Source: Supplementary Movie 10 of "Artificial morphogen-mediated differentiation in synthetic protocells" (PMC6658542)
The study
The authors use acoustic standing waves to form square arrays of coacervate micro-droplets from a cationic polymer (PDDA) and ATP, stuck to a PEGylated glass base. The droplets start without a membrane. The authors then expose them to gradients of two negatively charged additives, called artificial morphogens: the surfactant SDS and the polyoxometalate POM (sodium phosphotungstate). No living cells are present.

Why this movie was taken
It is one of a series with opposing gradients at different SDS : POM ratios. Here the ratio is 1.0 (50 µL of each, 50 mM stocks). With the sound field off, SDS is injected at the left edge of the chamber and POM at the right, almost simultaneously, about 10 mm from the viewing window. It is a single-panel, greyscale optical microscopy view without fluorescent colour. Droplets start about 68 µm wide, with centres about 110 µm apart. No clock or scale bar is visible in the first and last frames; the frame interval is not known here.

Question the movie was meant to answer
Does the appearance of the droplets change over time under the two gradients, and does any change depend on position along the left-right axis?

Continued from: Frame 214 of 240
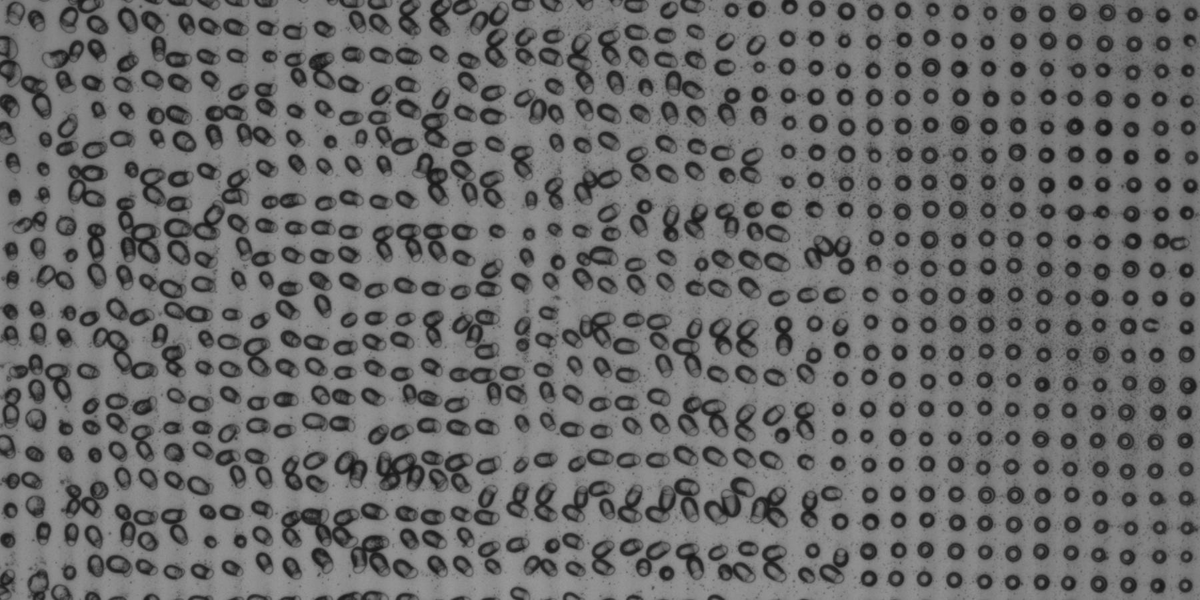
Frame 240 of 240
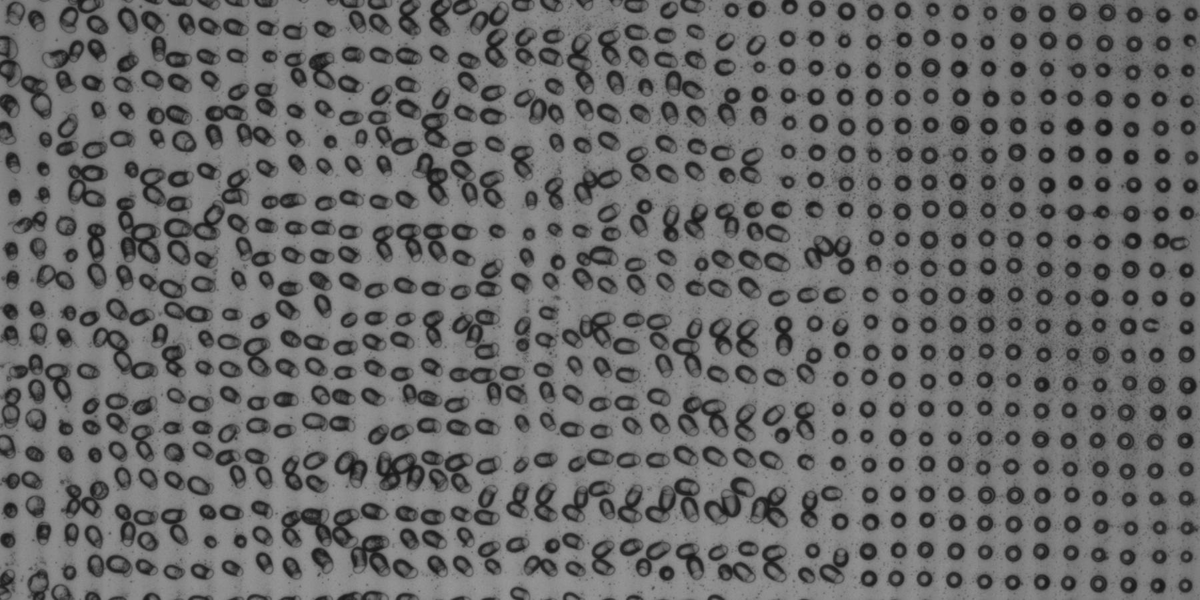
The protocell population ends the movie in a stable, position-dependent pattern. Lobed bodies occupy roughly the SDS-facing two-thirds, and round bodies with lumens or rings occupy the POM-facing third. No front advances over this longer interval: nearly all lobed bodies keep their contacts and thin-walled caps, and bullseyes near POM do not resolve further.

The arrest is not complete beside the SDS source. A few lobed bodies there broaden as their pale interiors enlarge and their walls thin, and another darkens internally. Net water entry probably still inflates these vesicles, perhaps because SDS is weakening their walls, while most of the array is set.

Initially similar droplets have therefore taken different forms according to their place between the two sources. The boundary lies closer to the SDS side in the upper rows, so the gradients probably were not perfectly parallel, perhaps because of uneven flow. A sharp boundary would fit a threshold, with high POM making a contracted, stiff-walled vesicle and lower POM allowing it to swell and lobe. That remains a guess, because POM produced no separate visible front here and wall composition is unseen.

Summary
These protocells are membrane-free PDDA/ATP liquid droplets whose charge pairing can be rearranged by competing anions. They showed no internal response through frame 32, though outlines became slightly less round, most visibly near POM. By frame 62, a change sweeping from the SDS side had turned interiors dark and granular to about mid-array. Behind it, droplets became elongated bodies with a clear cap and left their lattice sites. An incoming anion probably displaced ATP from PDDA, separating a dense complex from watery pockets, which then merged into a lumen. Rings or specks reached most droplets by frame 109 and virtually all by 139, while lobing slowed. Many droplets gained a lumen but stayed round. Lobing almost stopped soon after frame 169, and the boundary held from frame 199 to 240, although a few bodies beside the SDS source kept swelling. Touching bodies kept separate outlines, which fits a gel-like or solid wall.

The sweep from the SDS side does not make SDS the sole cause. In the authors' single-additive movies, SDS alone gave opaque round bodies, whereas POM alone gave granular interiors, lumens and lobed bodies, starting at the edge opposite the stated POM injection side. The lobed and lumen-bearing forms here therefore resemble POM vesicles, with SDS's share unresolved.

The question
Yes: appearance changes over time and depends on position along the SDS–POM axis. Similar round droplets in frame 1 become, by frame 240, lobed, displaced bodies across roughly the SDS-facing two-thirds and round bodies with lumens or rings toward POM. Frames 62 and 139 show the response advancing from the SDS side; frames 199 and 240 show the stable boundary.

The movie answers this descriptive question clearly. It only partly answers why. Related work links contracted vesicles to high POM near its source and swollen ones to lower POM farther away (PMC6941959), which matches the order here. Without chemical labels, the movie cannot show what the walls contain or whether the SDS:POM ratio sets the boundary. The unknown frame interval prevents rates in real time.

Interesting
First, the early response travels farther than lobing, and the delay between them grows from about 13 frames at the SDS edge to more than 50 at the late front. This could mean separate dose thresholds, or high POM stiffening walls before they lobe. I am confident of the separation, but not its cause. Uniform doses of SDS, POM and mixtures would test it.

Second, clear caps in mid-array mostly point away from the SDS source, whereas orientations nearest that source are more mixed. Polarity could record one-sided wall setting, or flow toppling upright two-part bodies. The bias is fairly clear; its mechanism is uncertain. Side-view or confocal imaging with tracer beads, and gradients formed without flow, could separate these.

Third, neighbours differ: smaller droplets clearly begin restructuring earlier than larger ones at the same place, round bodies persist among lobed ones, and two small elongated bodies lie near POM in frames 199 and 240. Surface-to-volume ratio probably explains the early onset; adhesion or viewing angle may explain some odd shapes. Tracking initial size against fate, plus three-dimensional imaging, would test this.

